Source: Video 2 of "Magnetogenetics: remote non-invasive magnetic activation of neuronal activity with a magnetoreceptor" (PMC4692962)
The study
The authors express a pigeon iron-sulfur cluster assembly protein, Isca1 (which they call MAR), in HEK-293 cells, cultured rat hippocampal neurons and C. elegans, apply an external magnetic field, and test whether cell activity or behaviour is affected.

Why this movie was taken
It belongs to the calcium imaging of primary hippocampal neurons from embryonic day 18 rats, transfected with MAR together with the calcium sensor GCaMP6s and imaged in Tyrode's solution with a 40X water immersion objective. There is one panel, a false-colour map of the relative change in GCaMP6s fluorescence (ΔF/F0), from dark blue (0) to dark red (1), as on the colour bar. Colour shows change from baseline, not raw brightness. A magnetic field of the order of millitesla is applied during recording; its times are not known from the text or the two frames seen. No clock is seen in those frames, the frame interval is not stated, and the white scale bar has no printed length.

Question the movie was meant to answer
Does the calcium signal of MAR-transfected neurons change over the recording with the magnetic field, and if so when, where and how often?

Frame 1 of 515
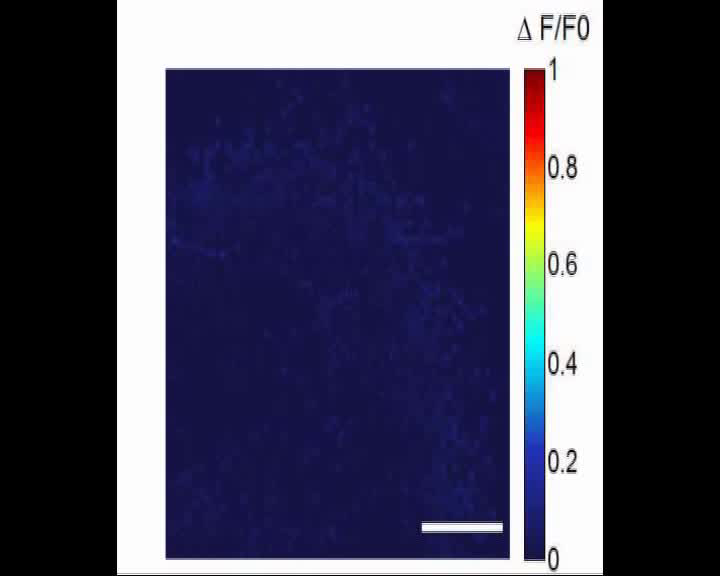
These cultured rat hippocampal neurons are quiet at the start, with cytosolic calcium close to its baseline level. GCaMP6s reports ΔF/F0 near zero almost everywhere, and only faint speckle, roughly 0.1 or less, hints at a broad patch and a few thin strands that are probably cell bodies or neurites. A resting neuron nearly vanishes in this map because its steady fluorescence is divided out, so a blank area may still contain cells.

In neurons generally, pumps and exchangers hold resting calcium near 100 nM, about ten-thousandfold below the outside. Depolarisation opens voltage-gated calcium channels, glutamate opens NMDA receptors, and internal stores can add more. GCaMP6s binds this calcium and brightens, then decays over a second or more, so it blends closely spaced spikes into one transient.

The experiment asks whether MAR, an iron-sulfur cluster assembly protein, lets a millitesla field trigger such calcium entry. How it would open a channel is not established, and physical estimates have questioned whether the forces suffice. Hippocampal cultures also often burst spontaneously through their synapses, so a later rise would need to follow field onset repeatably, and be absent without MAR. Whether the field is on now cannot be told.

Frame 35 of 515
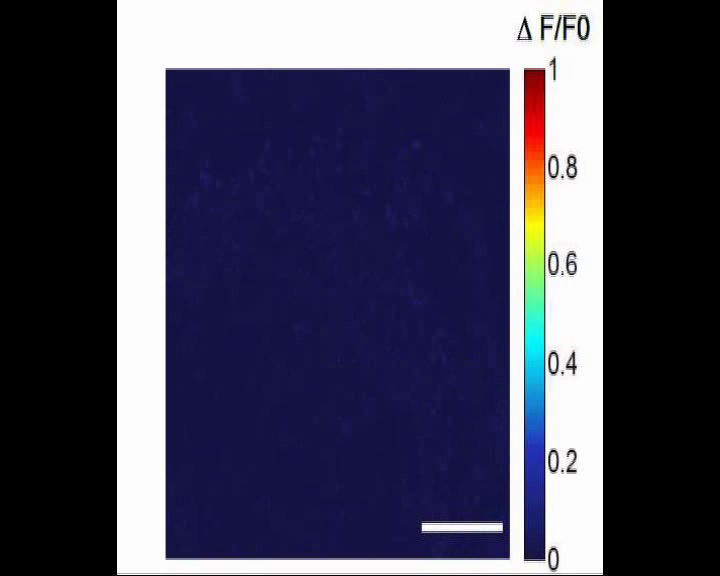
The neurons stay silent through this stretch: no cell body or neurite produces a calcium transient, and GCaMP6s remains near baseline throughout. A burst of spikes would be expected to lift the signal across a whole soma or along a process and then decay smoothly. Here there is only weak, granular speckle, mostly in a loose arc with no neuronal outline, and it drops in two abrupt steps, at frames 21 and 26, until the field is almost blank.

The whole arc dims at once, from one recorded image to the next, and is steady before and after. Pumps and exchangers clearing calcium, or slow bleaching of the sensor, would give a gradual decline, so a change in background light, focus or the baseline calculation fits better. Because the map stops at zero, any fall below baseline would be hidden. The thin strands noted at the start have faded too, so they are weak evidence for neurites.

This quiet run gives a useful baseline for judging later rises, but without field times it cannot show whether the neurons are unstimulated or simply unresponsive.

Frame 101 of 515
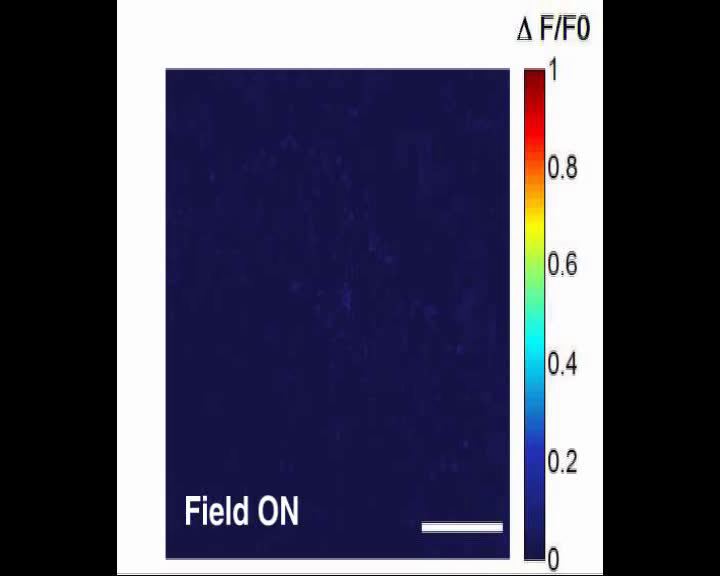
The neurons are still at baseline as the magnetic field comes on, and none has answered it yet. The "Field ON" label appears at frame 101, so the quiet stretch before it now reads as a pre-field baseline rather than possible unresponsiveness to a field, as I had left open.

GCaMP6s shows only scattered specks of about 0.1 or less, with no soma or neurite lighting up as a unit. A slightly stronger speck near the middle of the culture at frames 76-90 precedes the label and is gone by frame 91, so noise or a brief local calcium entry would both fit. A second faint patch, barely above the background scatter, is present in the image held from frame 96, also before the label.

If the field directly opened a calcium channel, GCaMP6s would normally report it within a fraction of a second to seconds. The image shown at frame 101 was recorded before the label appeared, so this silence says nothing yet about a response, fast or slow.

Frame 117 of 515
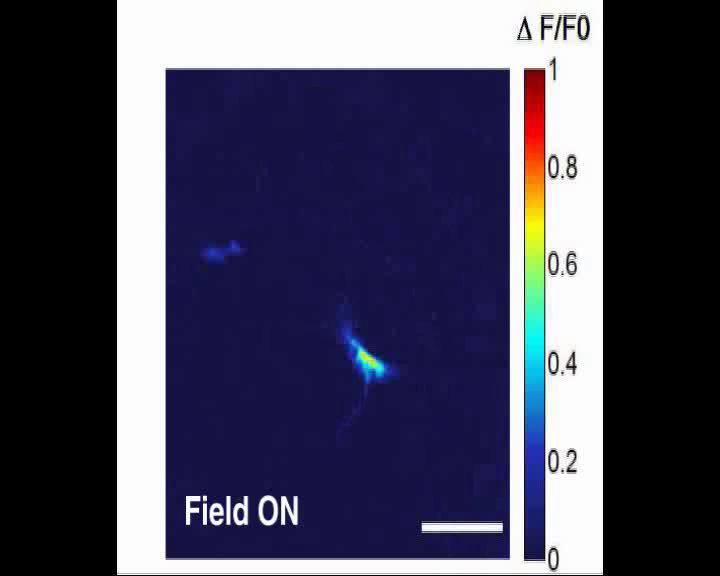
One neuron now fires the first clear calcium transient of the recording, with the field on. GCaMP6s climbs to about 0.6 in a wedge-shaped region, probably the soma or a proximal dendrite, and stays near 0.1-0.2 in the processes leaving it. A faint signal of about 0.05 fills the broader region just above from frame 102, the first image recorded after the label; a thin process below is outlined at 107, and the wedge reaches about 0.1 at 112 before the steep rise at 117, 16 frames after the label.

That weak foot followed by a steep rise would fit mild depolarisation reaching spike threshold, after which voltage-gated channels admit calcium in a burst. New images arrive only about every five frames, however, so the steepness may reflect the sampling. A separate pair of small patches also reaches about 0.2 by frame 117, perhaps another neuron driven through synapses or a process of the same cell.

The rise follows field onset, but a single event could still be a spontaneous burst. The central speck seen before the field lies beside this cell, on none of its lit parts, so it is not a convincing precursor. The barely detectable patch in the last image before the label does lie over the same upper region, so a start just before the field cannot be fully excluded.

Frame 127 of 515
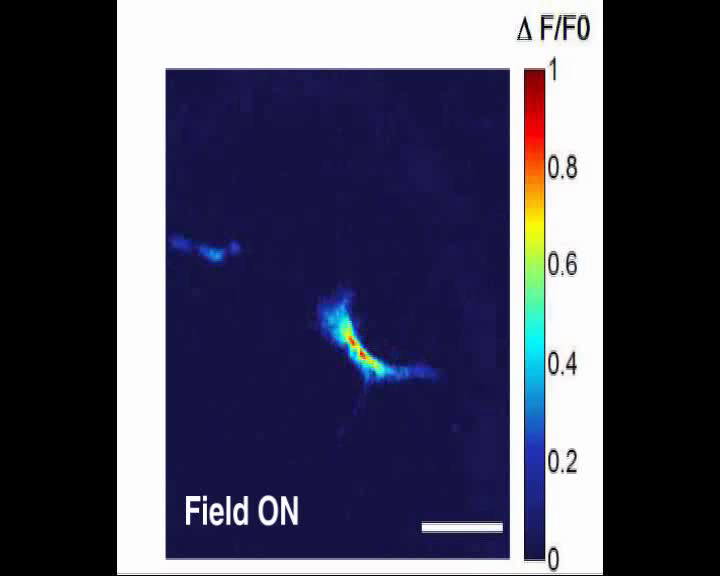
The calcium rise is spreading through the neuron while its starting segment is already near its peak. GCaMP6s reaches about 0.9 along the curved core by frame 122, and by frame 127 the core has stopped climbing, but a broader region above has risen to 0.3-0.4 and a process on the opposite side to about 0.2. The unchanged signal from 117 to 120 is probably one recorded image held, so it need not mean a pause in calcium entry.

The core now looks more like a thick proximal dendrite, with the broad region perhaps the soma. A spike would invade both within milliseconds, so the staggered rise may reflect continued firing, with thin processes filling faster because they have more membrane per volume. A calcium wave from internal stores is also possible. The thin lower process stays faint.

The separate patches rise to about 0.3 and gain a segment farther out, as if strung along one neurite. Their joint rise fits synaptic drive or a shared stimulus, and does not single out the field.

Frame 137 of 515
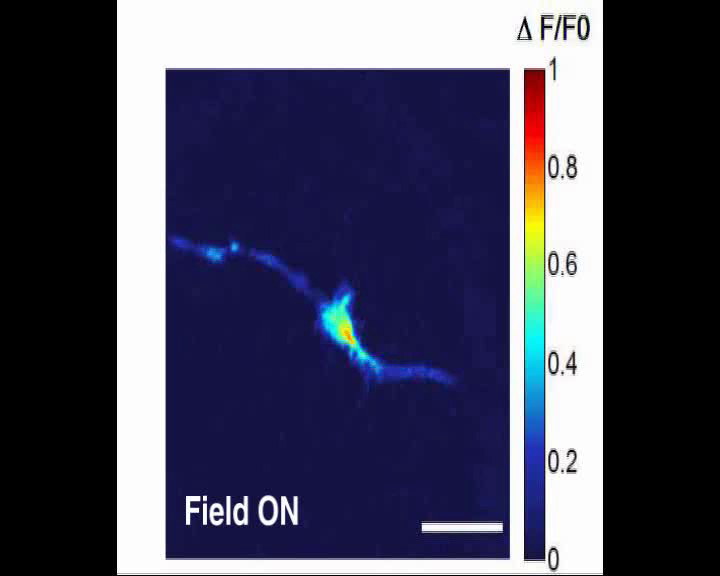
The neuron's calcium signal now peaks where the soma meets the proximal dendrite, because the dendrite has started to recover while the soma is still filling. GCaMP6s falls from about 0.9 to 0.4-0.5 along the lower part of the core, while the broad body above climbs to about 0.5 and the hottest point, now near 0.75, sits where the two meet. A dendrite clears calcium quickly because pumps in its membrane serve little volume; a soma fills and empties more slowly, so calcium need not be passing from one to the other.

A process joining the soma to the separate patches reaches about 0.2 by frame 137, so those patches probably belong to this same cell, and a second, synaptically driven neuron is now less likely. This link is thin yet lights late, first faintly beside the patches, which weakens my idea that thin processes simply fill faster. Several entry sites or regenerative release from internal stores could explain the patchy order. The field remains on, but its role is still untested.

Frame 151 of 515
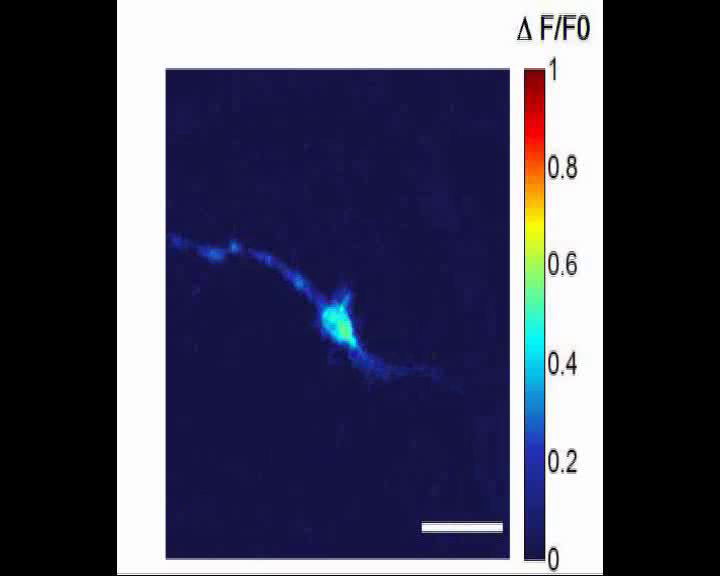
The neuron is now clearing its calcium, and recovery was well under way before the magnetic field went off. The "Field ON" label disappears at frame 151, 50 frames after it appeared, whereas GCaMP6s at the soma-dendrite junction has been falling throughout, from about 0.75 to just over 0.5, so field removal did not start the decline. A channel held open by the field would be expected to sustain the signal, unless it inactivated or pumps and exchangers outpaced it; a brief burst of firing fits more simply.

The lower dendrite empties fastest, to about 0.15, and the process beyond it nearly fades out, while the soma holds near 0.4-0.5. Compartments clearing at different rates would suffice for this pattern. The opposite process instead gains a spot near 0.3 by frame 142 and stays continuously lit, suggesting later local entry or release there.

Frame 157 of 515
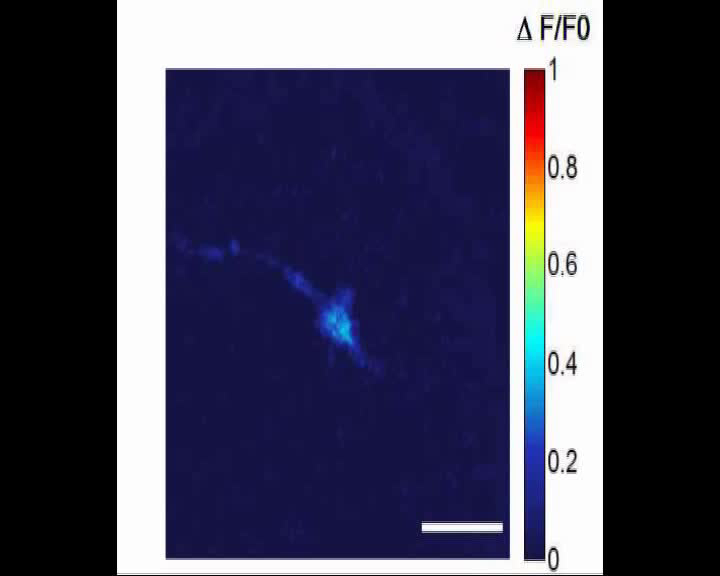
The neuron keeps clearing calcium with the field off, and every compartment is now returning toward baseline together. GCaMP6s at the soma-dendrite junction drops from just over 0.5 to about 0.35. The lower dendrite shrinks to a faint stub, and the process beyond it has vanished. Pumps and exchangers probably now outpace any remaining entry, while the sensor's slow calcium release stretches the visible tail.

The opposite process also dims, breaking into beads of about 0.1-0.2, so its later local entry or release has ended. These beads may be varicosities or thicker stretches, where less membrane per volume slows clearance.

The soma loses about 20% of its signal with each new recorded image, against about 10% in the last image before field removal, but the junction was already losing about 20% per image while the field was on. The quickening therefore began before removal in part of the cell. With a new image only about every five frames, it is too coarse to credit to the field.

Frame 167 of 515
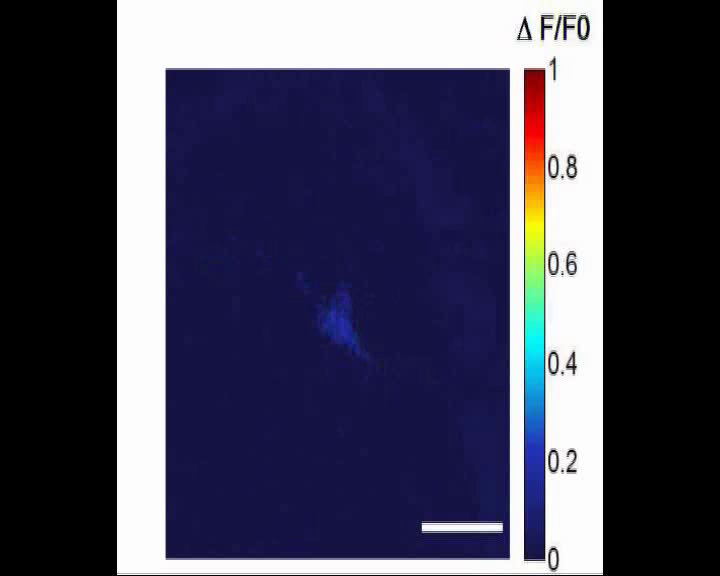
The neuron has almost finished clearing its calcium, and the soma is the last part still clearly lit. GCaMP6s at its brightest falls in the cell body from about 0.35 to 0.25 at frame 162 and about 0.2 at frame 167, each step removing about 30% of the signal, as expected when pumps and exchangers work with little new entry. The beaded process is gone by frame 167 apart from one faint bead near the soma, which supports faster clearance in thin branches, although a dim branch also drops below detection sooner.

The hot spot at the soma-dendrite junction has nearly levelled out, probably by diffusion and by the end of local entry. The fractional decay has kept quickening since the field went off, but firing that was already tapering would produce the same curve.

A very weak diffuse band, below 0.1, is also visible beside this cell and has been there since about frame 122. It has no neuronal outline, so background drift fits better than a second response.

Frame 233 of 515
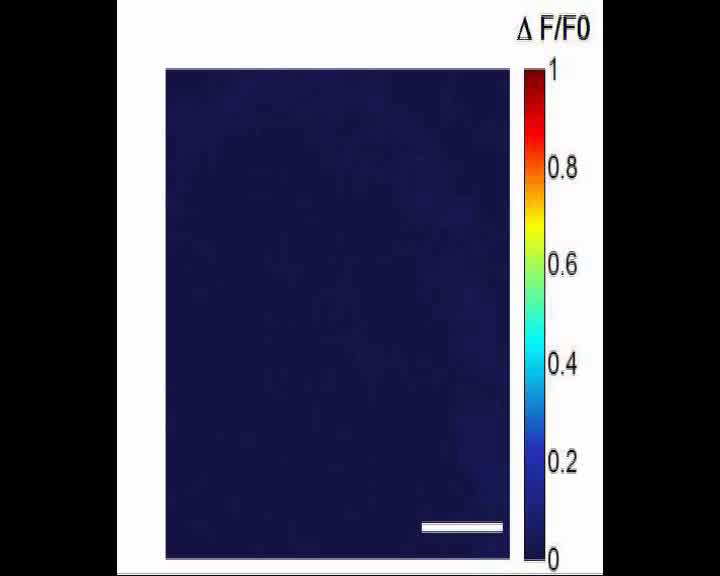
The neuron finishes clearing its calcium and returns to rest with the field off, with one small late rise on the way. GCaMP6s in the soma fades from about 0.2 to near 0.05 by frame 189 and is almost gone by frame 200. Meanwhile a small spot just below it, dark through frame 176, reaches about 0.15-0.2 by frame 178 and lingers faintly until about frame 211, so it outlasts the soma.

The spot may be a process taking in or releasing a little calcium locally, after a few late spikes or synaptic inputs. A slight shift of the cell or focus could also create it. With no field label showing, it is not evidence of a field response.

By frame 222 the neuron is indistinguishable from baseline, so the load was reversible and the cell can serve as its own control if the field returns. The diffuse band persists without a transient's decay, which further favours background drift.

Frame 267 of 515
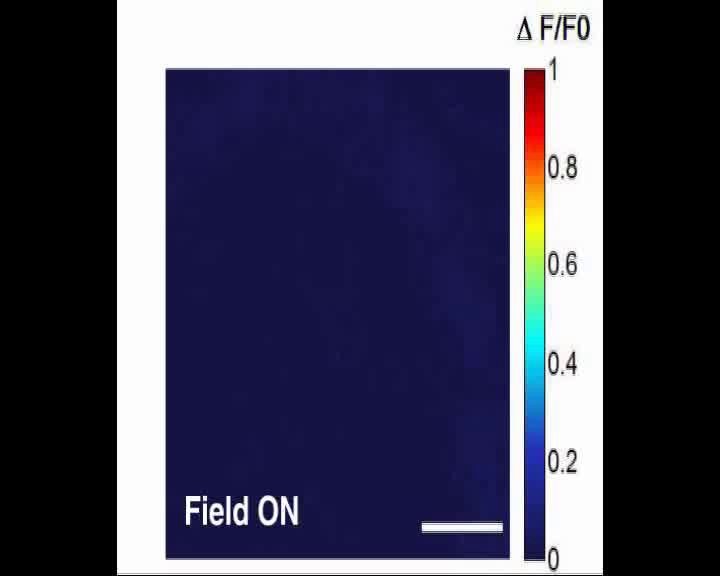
The neuron is still at rest as the magnetic field returns, so a second test begins from a quiet baseline. The "Field ON" label reappears at frame 266, and no soma or process has yet raised its calcium: GCaMP6s shows only isolated flicker and the same weak diffuse band. The image on show at frame 267 was recorded before the label, so it does not yet test the field.

With the field off, the cell finished its earlier transient and then fired no new large one. The pre-field stretch was similarly quiet, so spontaneous bursts seem infrequent here, which makes chance timing of the first transient somewhat less likely, though one event cannot settle it. By now any calcium-activated potassium current left by that burst has probably faded, so the cell should be excitable again.

Last time a faint somatic signal came in the first image after the label and the steep rise 16 frames after it. A field-driven response with the same delay should become steep near frame 282; silence through that window would favour a spontaneous first event, or a response that fatigues.

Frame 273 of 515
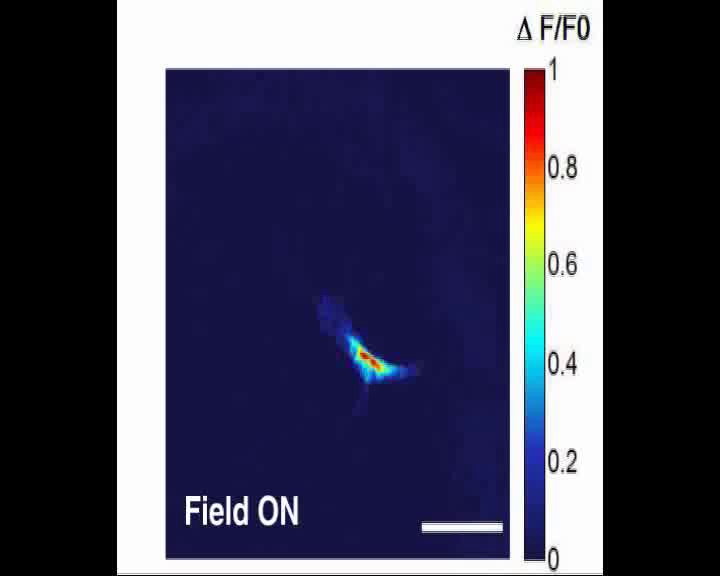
The same neuron fires a second large calcium transient soon after the field returns, in much the same place as the first. GCaMP6s rises from baseline to 0.15-0.2 in two separate patches at frame 268, the first image recorded after the label, one in the upper soma and one where the lower process joins the dendrite. By frame 273 the proximal dendrite between them reaches about 0.9, while the upper soma stays near 0.1.

Voltage-gated channels opened by a burst of spikes probably carry most of this calcium. The strong dendritic signal could reflect dense channels or a high surface-to-volume ratio. The patchy start argues against one wave spreading from a single site.

The steep rise follows the label by 7 frames, about half the 16 frames of the first transient, so the response is quicker this time; in both, a weak signal precedes it in the first image after the label. Two onsets followed by two transients, with quiet between, strengthen a link to the field but do not prove MAR caused it: chance bursts, or currents or movement induced by switching the field, remain possible without a MAR-free control.

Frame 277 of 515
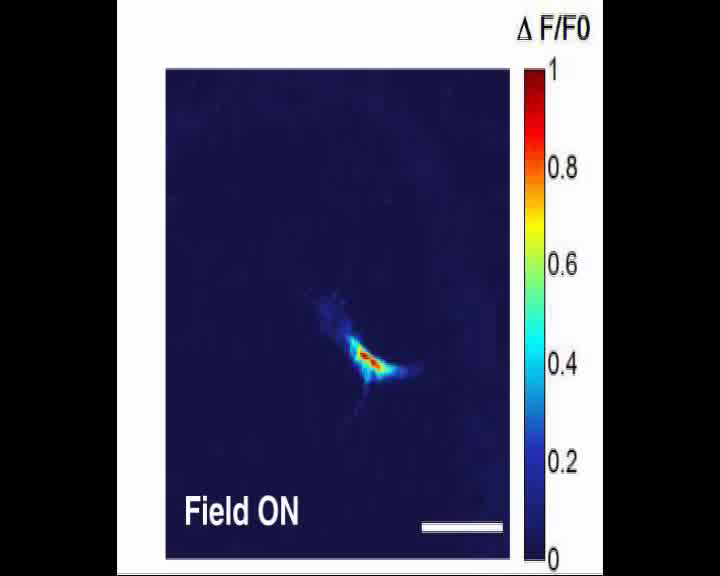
The neuron's calcium is high with the field on, but nothing measurable has changed since frame 273, and no new recorded image has arrived to show whether it is still rising. GCaMP6s stays at about 0.9 in the core and 0.1-0.15 in the broad region above it. The faint processes look slightly crisper at frame 277, but their level has not risen, so sharper rendering of one held recorded image explains this better than calcium spreading. The steadiness therefore does not show a plateau in which entry balances pumping.

The thin lower process now runs unbroken into the core, which also tapers into a side process and the broad upper region. Three branches meeting there would suit a small multipolar soma as well as a proximal dendrite, so my soma and dendrite labels are less secure than I implied, as is the idea that the dendrite outpaces the soma. In the first transient, the upper region rose after the core peaked; a repeat would suggest the same route of activation.

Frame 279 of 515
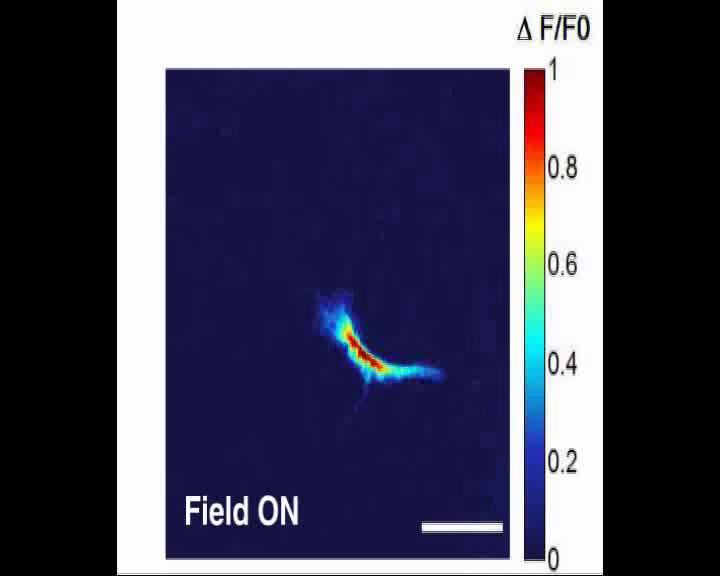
The neuron is still loading calcium in its second transient, with the field on. In one new recorded image, at frame 278, GCaMP6s reaches about 0.95-1 along a longer stretch of the core, the adjoining upper region rises from about 0.15 to 0.2-0.4, and the side process climbs to about 0.4 well beyond its former end. The core may exceed the map's ceiling of 1.

The rise extends both ways within one sampling step, which fits continued firing that opens calcium channels throughout these compartments; a wave of store release is possible but unresolved. As in the first transient, the upper region lags the core, hinting at a repeated route of activation. The thin lower process stays near 0.1, so calcium entry there is probably weaker, or background light dilutes its signal. None of this separates a field effect from a spontaneous burst.

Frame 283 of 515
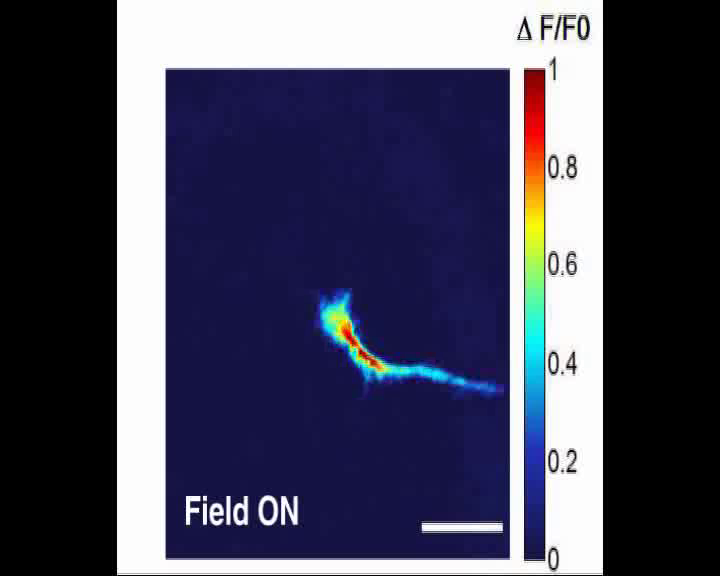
The neuron is still loading calcium in its second transient, with the field on, but the rise has moved outward from a core that has stopped climbing. GCaMP6s holds near 0.9-0.95 in the core, while the broad upper region climbs from 0.2-0.4 to about 0.5-0.6 and the side process lights continuously at 0.3-0.4 almost to the edge of the view. The upper region now shows two short projections, which again favours calling it the soma, and its lag behind the core repeats the first transient.

The side process has lengthened stepwise over successive recorded images. A spike would cross it within milliseconds, so this advance makes a regenerative wave of store release, or calcium spreading by diffusion, somewhat more plausible than I allowed, though continued firing could also lift distal calcium slowly into view. The thin lower process instead shortens to a faint stub, so entry is not rising uniformly. A similar route in both transients points to the cell's own wiring and channels, whatever triggered them.

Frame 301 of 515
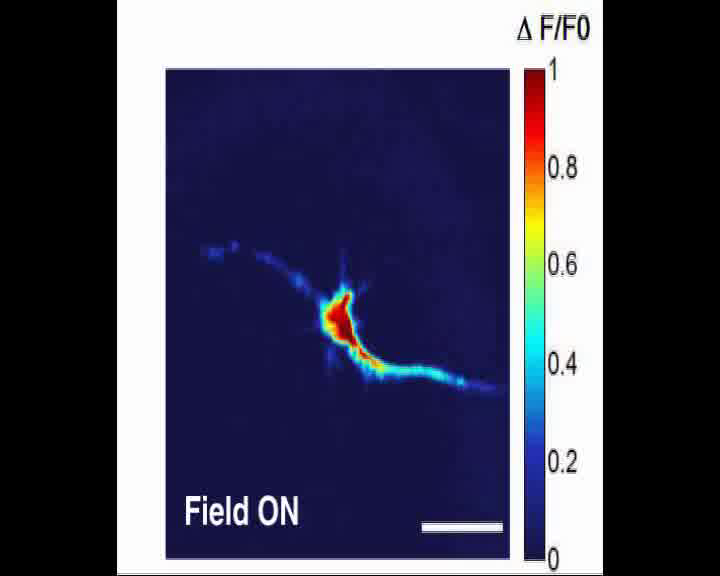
The neuron's second calcium transient now peaks in the soma, with the field still on and the dendritic core starting to recover. GCaMP6s climbs in the soma from about 0.5-0.6 to 0.9-1, well above its first-transient level, while the core's bright stretch narrows toward the soma. Diffusion from the dendrite cannot alone lift the soma above it, so I gave diffusion too much weight in the last note: local channel entry or store release probably contributes, though ΔF/F0 compares compartments only roughly.

The side process stays near 0.4 but dims at its far end. On the other side of the soma, a beaded process shows one faint spot at frame 295, then lights over a long stretch to about 0.2 by frame 298, together with fine processes. This late recruitment recalls the first transient and fits continued firing or a slow calcium wave. The spot below the soma also returns, so it is probably a real process rather than a focus shift. The larger response argues against fatigue, but not against a spontaneous burst.

